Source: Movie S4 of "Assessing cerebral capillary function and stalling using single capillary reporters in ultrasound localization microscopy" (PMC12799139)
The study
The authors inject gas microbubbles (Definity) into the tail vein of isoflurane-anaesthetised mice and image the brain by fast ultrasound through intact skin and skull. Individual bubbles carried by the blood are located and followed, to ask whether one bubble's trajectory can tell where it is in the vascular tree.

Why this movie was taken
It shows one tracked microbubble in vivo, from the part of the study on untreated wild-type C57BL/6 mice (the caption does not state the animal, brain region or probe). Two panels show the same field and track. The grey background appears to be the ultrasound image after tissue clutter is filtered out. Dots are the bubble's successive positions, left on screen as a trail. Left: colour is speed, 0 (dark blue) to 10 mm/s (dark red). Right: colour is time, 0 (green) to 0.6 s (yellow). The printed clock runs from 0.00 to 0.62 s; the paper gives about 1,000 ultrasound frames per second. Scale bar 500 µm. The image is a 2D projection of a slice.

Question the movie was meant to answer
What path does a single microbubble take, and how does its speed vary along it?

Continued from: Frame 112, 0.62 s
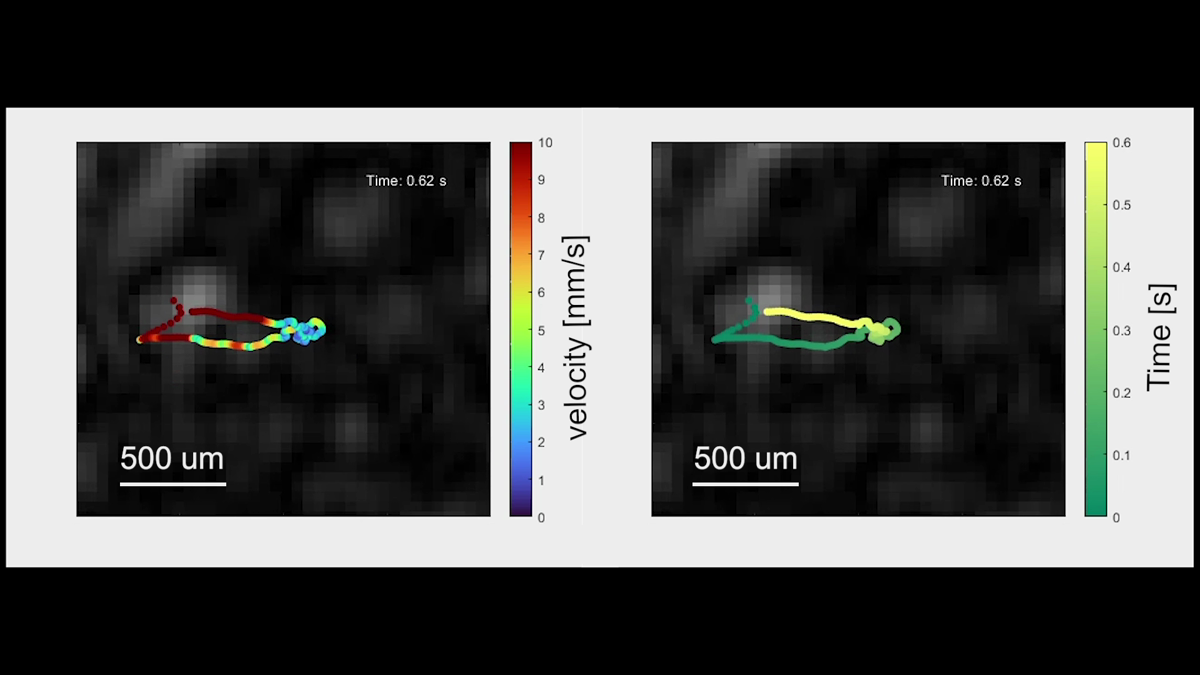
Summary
Blood enters brain tissue through arterioles, slows in the capillary mesh as flow divides, and speeds up again where venules merge. A microbubble carried inside the vessels reports this passage. The track opens with a leg near 30 mm/s and an apparent hairpin turn (0.00–0.02 s), but no distinct echo lies under that leg, so it may be a false or different bubble joined by the tracker. From there the blood carried one bubble with a clear echo, at about 12 mm/s and then 4–8 mm/s, along a probable small arteriole or first capillary branch (to 0.12 s). It nearly paused at about 0.13–0.16 s, resumed, and took a tight hook near 0.21 s. From then until about 0.56 s, blood moved it slowly through a compact knot, at first near 2 mm/s, later at about 0.7–0.8 mm/s net, and near 2 mm/s again as it began to leave. This best fits precapillary and then capillary passage; mouse cortical capillaries average about 1 mm/s in other work (PMC10362155). The bubble then accelerated, leaving at about 12 mm/s by 0.62 s along a separate path running opposite to its inflow, probably a venule. Vessel types are inferred from speed and route.

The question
The movie answers this partly. The measured path is clear from about 0.05 s on: an inflow leg, a slow winding knot and a fast return leg about 120–140 µm from the inflow. Speed falls from the top of the scale (0.03 s) to intermediate values (0.12 and 0.19 s), reaches capillary-like values (0.39–0.52 s), and climbs back to the top (0.60–0.62 s). This supports an arteriole–capillary–venule transit without a lasting stall, and the authors' legend calls it a bubble passing through a capillary. It does not prove one: vessel walls are not visible, motion across the slice is hidden, speeds above 10 mm/s are clipped in the colour scale, position error affects the slowest values, and overlapping echoes could have made the tracker switch bubbles. The echo sits about 60 µm to one side of the track during fast and slow phases alike, probably a display mismatch and not a sign of a second bubble.

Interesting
1. Inflow and outflow run side by side in opposite directions. If they are an arteriole and a venule, some oxygen might pass between them, although 120–140 µm is far for much exchange. The opposing paths are fairly secure in projection; the exchange is speculative. Two-photon angiography with oxygen imaging, or 3D tracking, could test it.

2. Outflow beside the knot is faster than inflow there, and the rise is abrupt. The bubble may have entered a large venule almost directly from small vessels. My confidence is low, because cortical venules in mice average about 2.4 mm/s and arterioles about 5.6 (PMC10362155), and vessel tilt or bubble switching could mislead. The outflow ends about 30 µm from the unsupported first leg, which heads the same general way, so that leg may show another bubble in the same draining vessel. Many bubbles tracked through the site in 3D would give true speeds, directions and diameters.

3. Flow nearly paused at 0.13–0.16 s, then recovered. This could be a brief hold-up at a branch, but a vessel dipping through the slice is at least as likely. A precapillary sphincter is a poor fit by itself, because blood cells run faster through it (about 8.7 mm/s) than in the first capillary beyond (about 4.7 mm/s; PMC6971292). Repeated transits with 3D imaging and ECG timing, then two-photon imaging of the branch, could separate these.

